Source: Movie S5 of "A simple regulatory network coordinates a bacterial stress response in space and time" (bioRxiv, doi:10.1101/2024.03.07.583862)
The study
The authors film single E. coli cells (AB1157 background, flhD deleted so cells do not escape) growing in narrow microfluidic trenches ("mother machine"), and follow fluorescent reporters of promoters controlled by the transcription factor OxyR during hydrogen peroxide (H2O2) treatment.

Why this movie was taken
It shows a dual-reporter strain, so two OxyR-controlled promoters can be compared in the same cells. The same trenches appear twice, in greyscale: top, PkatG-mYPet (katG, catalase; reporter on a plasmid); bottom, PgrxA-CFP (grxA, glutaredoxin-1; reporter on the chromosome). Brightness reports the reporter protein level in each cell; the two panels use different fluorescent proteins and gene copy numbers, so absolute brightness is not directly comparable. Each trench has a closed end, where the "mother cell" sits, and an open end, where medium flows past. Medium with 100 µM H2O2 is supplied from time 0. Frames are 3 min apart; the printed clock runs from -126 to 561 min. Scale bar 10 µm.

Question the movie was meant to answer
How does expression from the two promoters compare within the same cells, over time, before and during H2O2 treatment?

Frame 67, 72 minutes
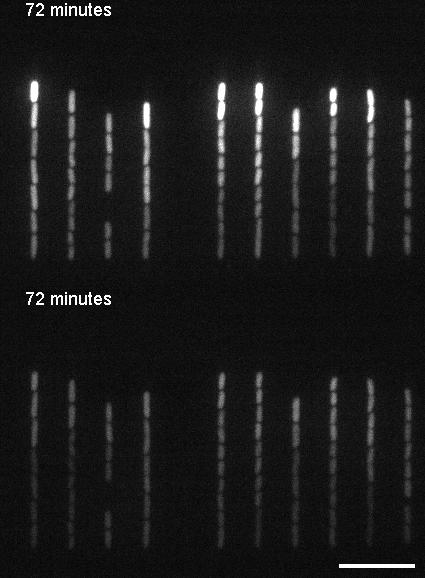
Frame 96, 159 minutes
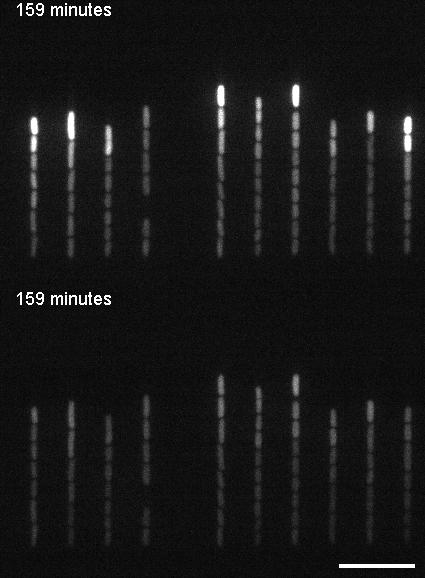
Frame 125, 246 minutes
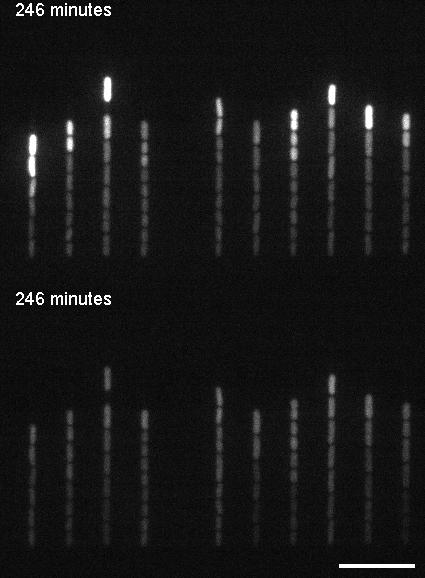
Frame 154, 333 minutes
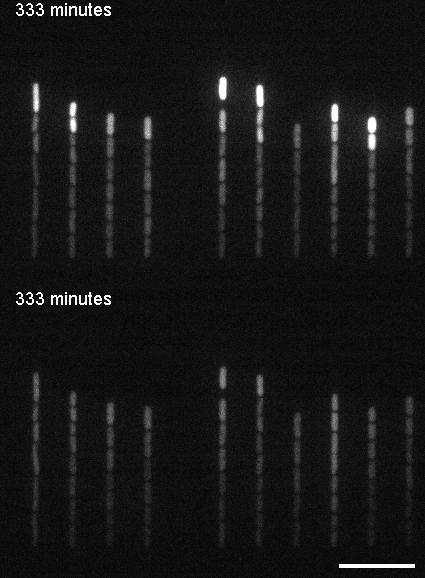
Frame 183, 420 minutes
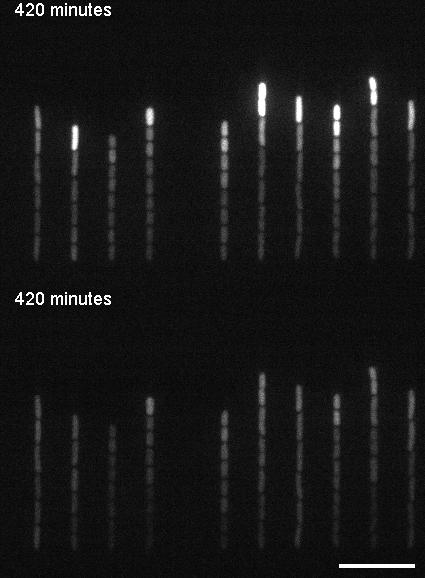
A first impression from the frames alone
Asynchronous katG re-induction pulses at the mouth, apparently paced by loss of scavenging siblings. Seen: after flow removes saturated outer cells, moderately dim siblings usually reach saturating PkatG-mYPet within about 6-12 min. The sequence recurs for hours out of phase between trenches, and the seventh lineage repeats it every 12-20 min around 357-420 min, well under one doubling. A fluctuating H2O2 supply should synchronise the trenches. Established: E. coli scavenges H2O2 and can shield cells behind it. Inference: growth pushes out and removes the shield, survivors are reoxidised, and new catalase rebuilds it. This would act like a relaxation cycle at constant external dose, with its period set by washout rather than by an OxyR clock.

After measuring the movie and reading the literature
Losing shielding neighbours switches on bacterial catalase gene
In a steady flow of hydrogen peroxide, each time the outermost bacteria of a trench are washed away the next ones usually switch on the catalase gene within minutes, independently in each trench, as the same laboratory had already shown in other terms for a related gene.

What cannot be tested here comes first: no movie measures H2O2, changes flow, or mixes in katG ahpCF neighbours. The cause below is therefore inferred, partly from an earlier paper.

The observation is real in all ten trenches of this movie. Each column grows outward, loses about one cell roughly every 12 min, and the cells left at the mouth brighten. Of 198 losses exposing a dim cell, 142 brought the outer cell to saturation at 6-12 min. Growth-corrected katG activity rose after 254 of 295 losses, in 10 of 10 trenches; cells at the same frame and height in trenches without a loss rose in 46 of 158. Losses are not synchronised, although mouth brightness shares a trace (r 0.033). The quoted 12-20 min repeat is too regular: intervals ran from 6 to 24 min.

That loss of cover drives the pulse is well supported. At one height, activity falls about sevenfold as the shield lengthens. A trench's column height predicts its own activity 3 min later (rho -0.40, 10 of 10 trenches; shift null SD 0.04), not that of other trenches. The constitutive reporter does nothing (97 of 199). trxC, hemH and grxA rise after losses in the other movies, grxA in S6 only modestly above its null (165/224 against 88/142), and lag correlations in S1 are near zero. Cells also brighten slowly before losses as they ride outward.

That newly made catalase closes a relaxation cycle is not established. Allowing for shield length, activity had not fallen 15 min after a large loss (27 of 52 events falling). It had fallen at 21 min (19 of 22; 14 of 15 in gap-free columns), but these are rare quiet spells and saturated points drop out. Cells lacking katG still raise PgrxA after 36 of 45 losses, so re-induction does not need KatG; too few large losses remain to test how it ends. Irregular washout forcing a responsive promoter explains the movie without a cycle.

The source paper gives the shielding premise and reports correlated fluctuations in this movie, using mother cells or averages (Figs 6, 7); its kymographs show the sawtooth uncommented (Figs 3D, 6A). PMC10935545, which I opened, already reports PgrxA in mother cells following barrier number inversely with a 4.5 min lag. New here is the katG, just-exposed-cell case with event counts; the possible katG overshoot is a lead needing unsaturated images.

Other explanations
1. Fixed gradient, cells brighten by riding outward. Against: shield dependence at one fixed height; no-loss cells at same frame and height rise in 46/158 only; outermost cells respond equally at any distance from the mouth in PMC10935545. For: slow rise before losses. Contributes; under 5% as sole cause. 2. Fluctuating H2O2 supply. Against: losses uncorrelated, other trenches do not predict. For: residual shared mouth signal r 0.033. About 2%. 3. Accumulation by slowed growth. Against: activity growth-corrected, 1.15-1.21 doublings/h at all depths, constitutive 97/199. For: the smooth flow fit could miss slowing of a single outer cell. About 3%, minor contribution possible. 4. Cell-autonomous OxyR clock. Against: irregular intervals, own-trench shift null. About 2%. 5. Glow or focus. Against: unsaturated CFP agrees in sign (211/307), losing a bright neighbour should dim the next cell. For: glow from newly bright cells may inflate deeper points. About 3%.

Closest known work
PMC10935545 (Cell Rep 2023, opened in passages). Same laboratory, device, dose. Same: barrier number fluctuates as cells are pushed out; PgrxA-CFP of mother cells anticorrelates with it, barriers leading by 4.5±1.5 min; sensitive to loss of a neighbour; scavenging makes the gradient; rapid induction near the opening. Differs: grxA and mother cells, not katG and newly exposed cells; event alignment and trench asynchrony not seen in the passages read. PMC7617757 (Cell Syst, published source paper, opened in passages): same data, katG steeper than grxA, pulse explained for step treatment, not for neighbour loss. Left as new: event-aligned katG re-induction in just-exposed cells with trench-wise timing, and a possible overshoot.

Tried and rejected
Regular 12-20 min period: rejected. Fixed gradient as sole cause: rejected. Synchronous supply: rejected for losses, tiny shared mouth signal remains. Self-ending pulse: not seen at 15 min (27/52), seen in selected 21-24 min spells. Bigger losses give somewhat more activity at matched shield and time since loss at 3-12 min, without a consistent pattern later. Lag correlation weak or absent in S1. Delta-katG: only 4 losses of 24 px or more (3 rose), so termination untested. S6 PgrxA-mYPet panel unused, 54% saturated. S4 and S2 lines of a check were cut off and not used. A check failed on an import.

